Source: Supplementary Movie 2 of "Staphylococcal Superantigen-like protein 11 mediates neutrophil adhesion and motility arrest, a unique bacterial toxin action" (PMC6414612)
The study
The authors add purified SSL11, a protein secreted by the MRSA strain Staphylococcus aureus USA300_FPR3757, to dHL60 cells (human HL60 leukaemia cells differentiated with DMSO into neutrophil-like cells, normally grown in suspension) and test how it affects their behaviour.

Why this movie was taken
It is the SSL11-treated recording; a companion movie shows cells incubated alone as the control. Wild-type dHL60 cells are incubated with 80 nM SSL11 in a fibronectin-coated plate on a 37 °C heated stage. No chemoattractant is mentioned for this movie. Single panel, differential interference contrast (DIC), greyscale, with no fluorescent marker. One image every 10 s for 30 min (181 frames). No clock or scale bar is visible in the frames supplied, and the scale is not given. The exact delay between adding SSL11 and the first frame is not stated.

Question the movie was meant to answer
During 30 min with SSL11, do the cells' shape, movement or contact with the coated surface change, and if so, when and in how many cells?

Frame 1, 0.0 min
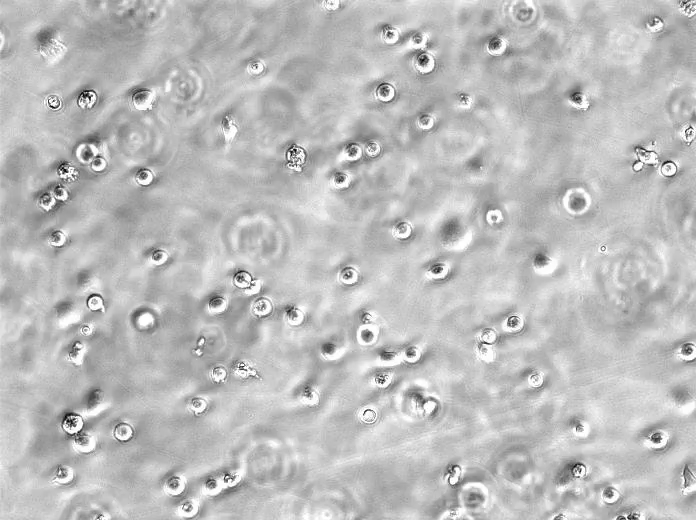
These are dHL60 cells, neutrophil-like leukaemia cells that grow in suspension but, once differentiated, can adhere and crawl. In neutrophils generally, integrins grip a coat such as fibronectin, actin polymerisation pushes out a thin leading lamella, and myosin II contracts the rear. A resting cell stays rounded under cortical tension, and crawling requires polarity plus adhesion that can be both made and released. SSL11 is known from other work to bind sialylated glycans such as sialyl Lewis X, carried by neutrophil surface glycoproteins including PSGL-1 (PMC5589262). The experiment asks whether that binding changes how the cells hold their shape, move or grip the fibronectin.

At the start, most cells are in the rounded, unspread state: they are compact and refractile, without broad lamellae or a consistent front and rear. Cells blurred into wide rings are still floating above the coat. A few soft, shaded, low-contrast cells lie among sharp round ones and are probably already flattened on the surface, so spreading may have begun before recording. Others are tapered, carry small protrusions, or are knobbly and coarsely granular, possibly blebbing or dying. One frame cannot show which round cells are attached. Because SSL11 was added at an unstated earlier time, this is not a certain pre-treatment baseline.

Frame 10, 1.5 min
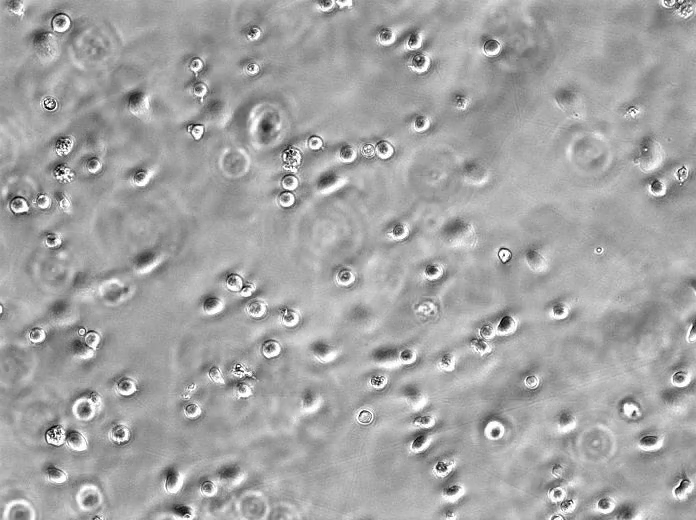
Two processes are running together: suspended cells are reaching the fibronectin surface, and some cells already on it are flattening. Newly arrived cells sharpen into focus and then stop, including two that settle beside the large granular cell and several that form a loose row low in the field. One that lands in the right half slides about one and a half cell diameters before it holds, so the first contact is loose and firms up within about half a minute. Most other in-focus round cells keep their positions relative to their neighbours, as do the soft, shaded cells that were already low on the surface.

A minority change shape. The cell near the upper right broadens into a thin, low-contrast patch without moving, one at mid-height on the right thins to a faint wedge in place, and the lobed cell at the right edge of the field also flattens. This fits integrin engagement with actin-driven spreading, though this recording alone cannot say how much of it SSL11 causes.

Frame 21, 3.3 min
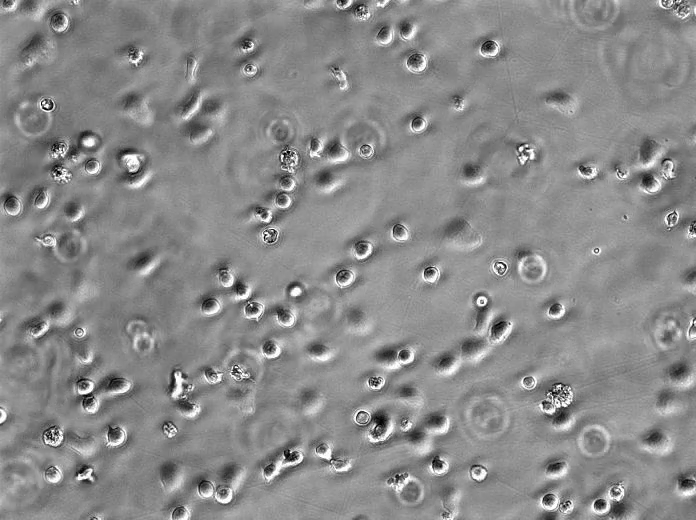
Attachment is now turning into spreading in more cells, while others are still landing. Cells that were rounded and refractile lose their sharp rim and flatten into soft, low-contrast patches in place: two of the three in the small column at upper left, while the third draws out into a thin strip, at least two in the loose lower row, and several toward the right edge. Their immediate neighbours stay crisp, so a focus shift is an unlikely cause. This fits integrins engaging fibronectin while actin pushes out a thin margin. The already flat cell right of centre broadens into an asymmetric fan, probably a lamella.

Attachment is uneven. One round cell leaves the row beside the large granular cell and glides about six cell diameters in under two minutes without polarising, so it is probably rolling or drifting in the flow rather than crawling; an in-focus round cell is therefore not necessarily a held one. Another cell extends a small point and largely withdraws it within about a minute. Many cells remain round, and I see no clear sustained crawling.

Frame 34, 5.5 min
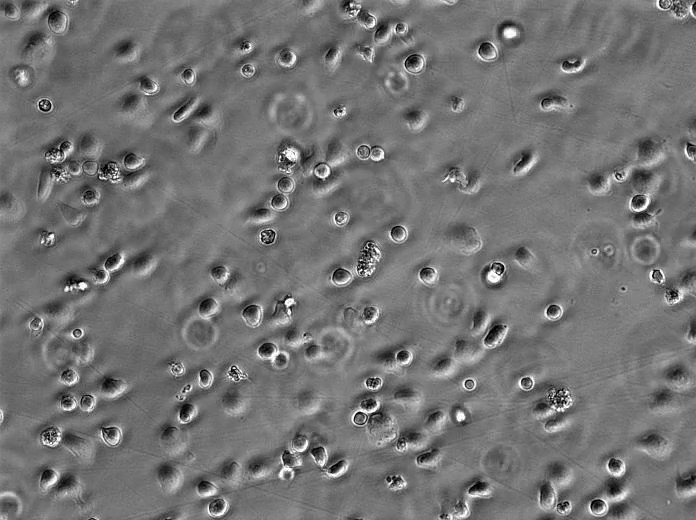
Cells keep arriving, and those that gain a hold on the fibronectin flatten within about two minutes. The small refractile cell against the large granular clump at lower right stays put, loses its rim by about 4.8 min and is now a soft, low patch. One in the central column and the large dark cell low in the field also flatten. This fits integrin anchorage followed by actin-driven spreading.

Attachment seems to be the dividing step. At the right edge, a tapered cell, its granular neighbour and a loose speck shift in nearly parallel paths, so flow probably carries them. Another cell there drifts likewise, stops near 4.8 min and then flattens with a fringed margin.

Spreading is not one-way: the flat upper-right cell draws its sheet in between 3.3 and 4.5 min and becomes a compact, crisp body with a narrow thread, which is contraction of the cell itself and probably driven by myosin. Several round cells hold position unspread, and sustained crawling remains absent. In the companion recording without SSL11, most cells at this time still keep a full round rim, so the flattening is more than fibronectin alone produces there.

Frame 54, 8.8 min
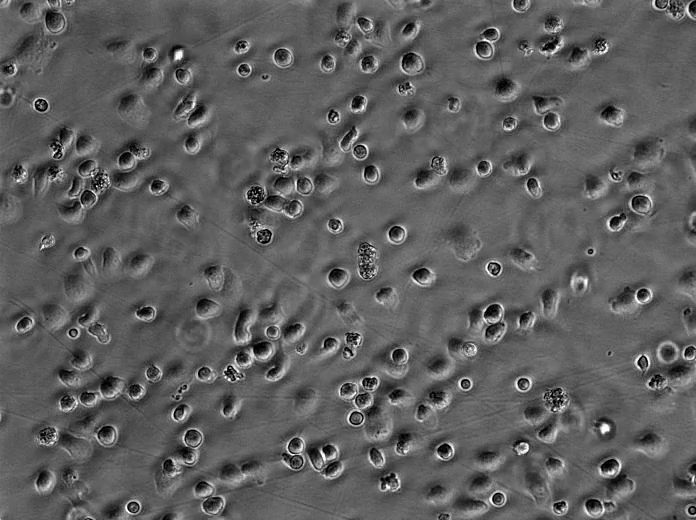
Anchored cells are now remodelling their shape as well as flattening, which means actin protrusion and contraction are still working while they hold the fibronectin. In the group left of and below the large granular clump, one rounded cell that had kept its place runs through a whole cycle in about a minute: it puts out a thin margin by 7.7 min, becomes a wedge at 8.0, a long curved form at 8.3 and a compact round body again by 8.7. It ends only about half a cell diameter away, so a protrusion formed and was taken back with little travel. A neighbour that landed by about 6.5 min stays ragged until 7.7, then bends into a comma and flattens to a soft patch by 8.8. A third, just above, extends a thin margin at 7.5–7.7 min and keeps its body in place. Probably actin pushes the margin out and myosin draws it in, which supports reversible spreading.

Landing continues, so the surface is more crowded; clusters could reflect chance settling or cell–cell adhesion. Several isolated round cells remain unspread, so the response is uneven.

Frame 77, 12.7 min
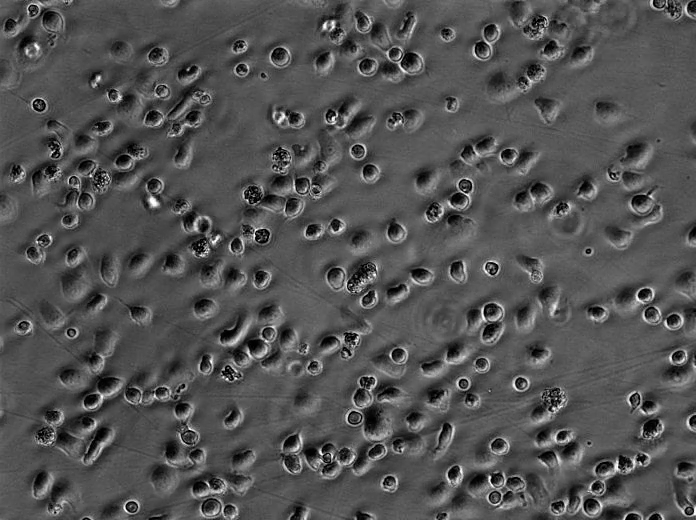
Attached cells are cycling between spreading and contraction, so flattening is not a stable endpoint. The fan-shaped cell right of centre draws in its ruffled margin from about 9.3 min, is a compact body by 10.2 and has thrown out a new thin sheet by 11.3. A nearby cell lengthens at 9.3–9.8 min, shortens by 10.5, lengthens again at 11.3–11.5 and is short by 11.8, with almost no net movement. Alternating actin protrusion and myosin contraction over persistent integrin contacts would explain this, with neither end holding the lead long enough to crawl.

New arrivals keep landing. A two-lobed cell that settles near 10.8 min holds its form for about 40 s, then flattens into a soft, low patch by 11.8 and is partly compact again at 12.7, so firm attachment can turn into spreading within a minute.

Toward the right edge, the tapered cell that flow seemed to carry stops by about 10.7 min and holds. Its granular neighbour moves farther on, briefly joined to it by a thin strand, perhaps a membrane tether. Several round cells stay fixed and unspread, so resting on the surface alone does not trigger spreading.

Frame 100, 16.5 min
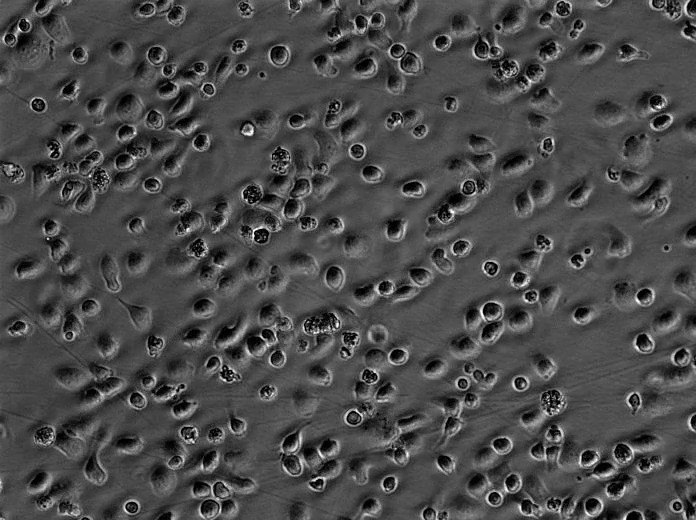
Attached cells keep alternating between protrusion and contraction over the fibronectin. The large dark cell low in the field thins into a broad, angular sheet by 13.0–13.7 min, thickens again from about 14.3 to 15.8, and is a faint, granular patch from 16.2. This fits actin pushing out the margin and myosin II pulling it back, though cells landing nearby partly obscure it.

More cells now look tethered. At lower left, a rod-shaped cell draws out into a bulb with a long narrow tail, while the tapered cell above it keeps its tail. Probably the rear fails to release its adhesions while the rest of the cell pulls away, which would limit net movement. Neutrophils that cannot contract the rear are known to stretch out in this way (PMC3808352).

The elongated granular clump near mid-field breaks away, shifts a few cell diameters by 14.0 min, then turns on the spot as one body against another granular cell. It is probably loosely held and being carried or tugged, not crawling.

The field is more crowded, yet several round cells remain fixed and unspread, and I still see no clear sustained crawling.

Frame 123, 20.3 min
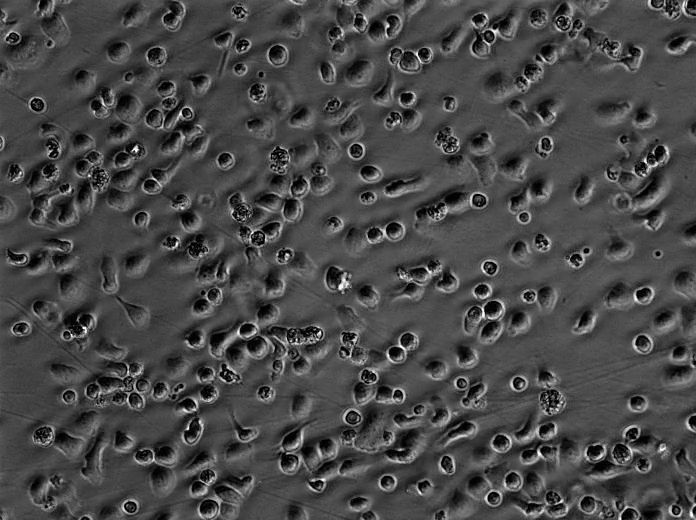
Most attached cells are still pushing and pulling without travelling, so their actomyosin machinery is working while their hold on the fibronectin mostly persists. The faint granular patch low in the field spreads into a broad sheet by 17.8–18.3 min, recedes at 19.0 and is broad again by 20.3. An oval cell just above mid-field becomes pointed by 18.2, stretches at 18.5, gathers and stretches again by 20.3.

One cell near the top now behaves differently. Its body advances steadily by between one and two cell diameters during this interval, in one direction, while a long straight tail draws out behind it. That is polarised movement with a slow-releasing rear, the nearest to crawling so far. A teardrop-shaped cell in the lower left half also carries a thin tail, but it keeps the same form and place throughout, so a tail alone does not mean movement. The tether can relax, too: the bulb-and-tail cell at lower left thickens back into a rod.

The elongated granular clump still swivels, so it remains loosely anchored. Cells keep landing and the lower-left group packs tighter, whether through settling or cell–cell adhesion. Several round cells remain fixed and unspread.

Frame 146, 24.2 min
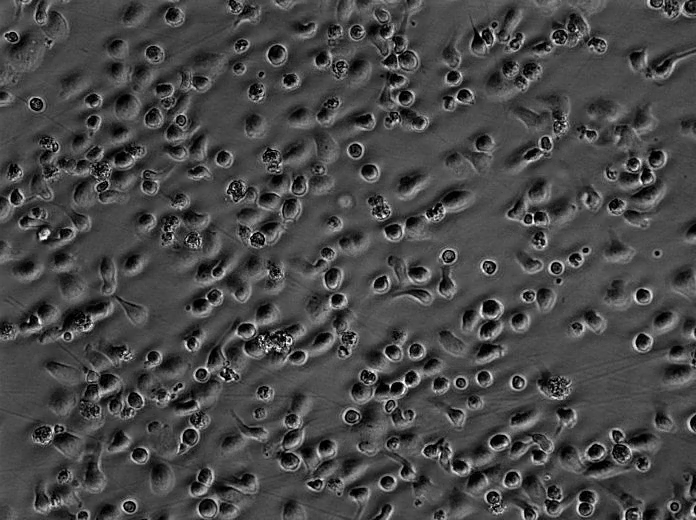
Most attached cells are still deforming far more than they travel, but a few can crawl slowly. The long-tailed cell near the top advances nearly two more cell diameters by 22.8 min; its rear then lets go, the tail shortens behind it, and the cell reaches the upper edge of the field. Front protrusion and rear release are therefore both possible under these conditions. Just below the large granular clump at lower right, another cell moves more than one cell diameter and by 24.2 min has a compact body with a tail behind it.

Others stay anchored. In the trio just below mid-field, once overlying granular cells move off by 21.7 min, one cell draws out into a curved band by 23.5 and keeps that form, while the pear-shaped cell beside it narrows to a spindle, then a bulb with a narrow neck at 24.2. The lower-left rod splays its free end at 21.0–21.7, gathers into a bulb on a long neck by 23.0 and thickens to a rod by 24.2, its other end fixed throughout. The teardrop cell scarcely changes, though granular bodies pass over it. A cell near the upper right edge now has a long process.

Many round cells remain fixed and unspread.

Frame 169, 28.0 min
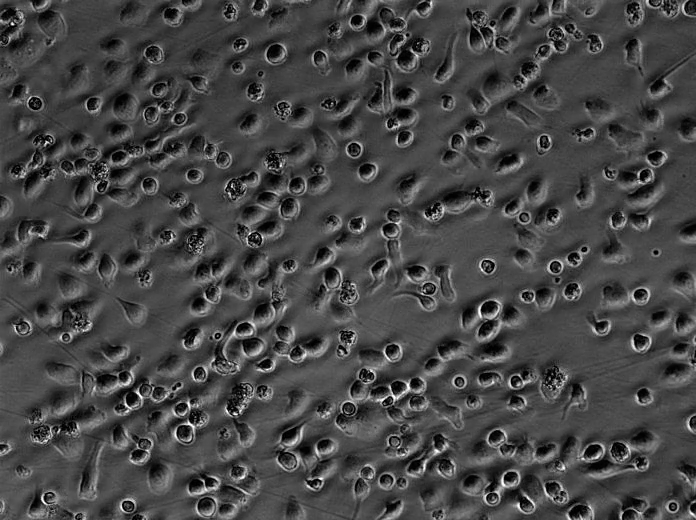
More attached cells are now stretched between a body and a persistent tail, so contraction is still deforming cells whose far ends stay anchored. Near the upper right edge, the body of the cell with the long process pulls about one diameter away as the process becomes straighter and thinner. Its neighbour slides against it, then backs off with a short tail. Others lengthen near the top, and a cell in the lower middle keeps its teardrop point from about 26 min. At lower left the rod shortens into a broad spindle at 25.5 min and is a long column again by 28.0, still fixed at one end. Poor rear release is a likely limit on travel, though membrane tethers are possible.

It is not an absolute limit. The tailed cell beside the large granular clump at lower right advances between one and two more cell diameters with its tail following, so it is crawling slowly. In the trio, the pear-shaped cell becomes a column while the curved band persists. The low granular sheet re-expands at 24.8 min, then shrinks.

A round cell slides about two diameters onto the band without polarising, and a granular clump shifts and turns, so both are loosely held. Many round cells remain fixed.

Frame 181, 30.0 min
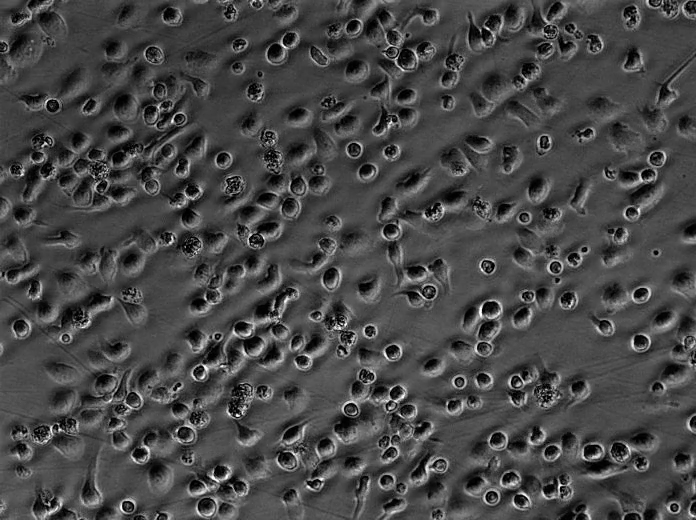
Attached cells end the recording still contracting and re-spreading, mostly in place, so their actin and myosin probably remain active while net travel stays small. The tailed cell left of the trio curls by 29.0 min, pulls in its tail and becomes a compact, soft-edged patch by 30.0, having moved only about a cell diameter. The short-tailed cell near the upper right edge also becomes a compact triangle. Tails can therefore be withdrawn without crawling following, so unstable polarity is probably a limit as well as rear release. The slow crawler near the large granular clump keeps its tail but stalls.

Other anchors hold. The long process near the upper right edge persists, and the lower-left rod draws into a bulb with a thin neck once more. In the trio, the column broadens and forks while the curved band shortens. The low granular sheet spreads again around 29.0–29.3 min, then recedes.

Across 30 min, spreading begins early but asynchronously, and roughly a third of cells keep a round rim. In the companion recording without SSL11, cells also cover the surface but more than four in five stay round, shift about and gather into clumps. The difference supports an SSL11 effect: firmer hold, more spreading and less movement.

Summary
DHL60 cells must anchor to fibronectin, spread by actin polymerisation and coordinate front protrusion with rear release to crawl. At 0 min most cells were round, some were still floating and a few were probably already spread. Flattening was visible in a minority by 1.5 min and extended to more cells by 3.3–5.5 min, usually within one or two minutes of a cell gaining a hold. The number of cells on the surface rose severalfold by 24–30 min, but from 8.8 min the share with a full round rim stayed near one third, so later arrivals joined a mixture already set.

Cells contracted as well as spread, first clearly at 3.3–4.5 min, and from about 8 min many cycled between broad, elongated and compact forms. From 16.5 min more carried tails, some withdrawn and others persistent to 30 min. Tracked cells typically shifted only about a tenth of a cell diameter in 3 min. Crawling was rare and slow: one cell near the top moved about three cell diameters at 16.5–22.8 min and released its rear, and another beside the large granular clump moved about three at 20.3–28.0 min. Round cells and granular clumps that went farther were probably carried. Probably actin and myosin stayed active over lasting integrin contacts, with polarity too unstable, and in some cells rear release too poor, for travel. Molecular activity was not visualised.

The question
Largely answered. With SSL11, shape and contact change: about two thirds of detected cells lack a full round rim from 8.8 to 30 min, an automated estimate that includes granular cells. In the companion recording without SSL11, cells land on the same coat in at least equal numbers, but 80–86% keep a round rim at all times compared. There, tracked cells shift about three times as far in 3 min and gather into clumps, so they are loosely held. SSL11 thus goes with early, asynchronous spreading, firm attachment and little movement. Limits remain: one recording per condition, a more crowded control, and an unknown delay after addition.

The later companion recordings agree. fMLP added without SSL11 sets cells moving within tens of seconds. When fMLP is added to what appears to be this same SSL11-treated field, most cells keep their places, so the hold resists a chemoattractant.

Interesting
SSL11 is known to bind PSGL-1 (PMC5589262), and antibody ligation of PSGL-1 enhances β2 integrin activation in HL-60 cells (PMC3849276). SSL11 might act this way here; the movie reports neither molecule. Blocking β1 or β2 integrins, or using an SSL11 mutant that cannot bind glycans, would test it.

Round and spread cells coexist side by side throughout. The difference is clear, its cause is not: cells may vary in differentiation, viability, integrin activation or SSL11-binding glycans. Labelled SSL11 with CD11b, sialyl Lewis X and viability staining, tracked from landing, would test this.

Some cells expand and contract repeatedly without travelling, including the low granular sheet, at irregular intervals of roughly one to three minutes. In keratocytes, strong adhesion likewise gives large, asymmetric cells with travelling waves of protrusion and slower movement (PMC3086868). The same balance may apply here, a guess that F-actin and myosin reporters would test.

Thin tails persist in some cells, notably near the upper right edge at 24.2–30.0 min, and the lower-left rod stays fixed at one end from about 14 to 30 min while its free end is rebuilt. Neutrophils with poor rear contraction stretch similarly (PMC3808352), but membrane tethers are possible. TIRF imaging of contacts and RhoA or myosin reporters would separate them.

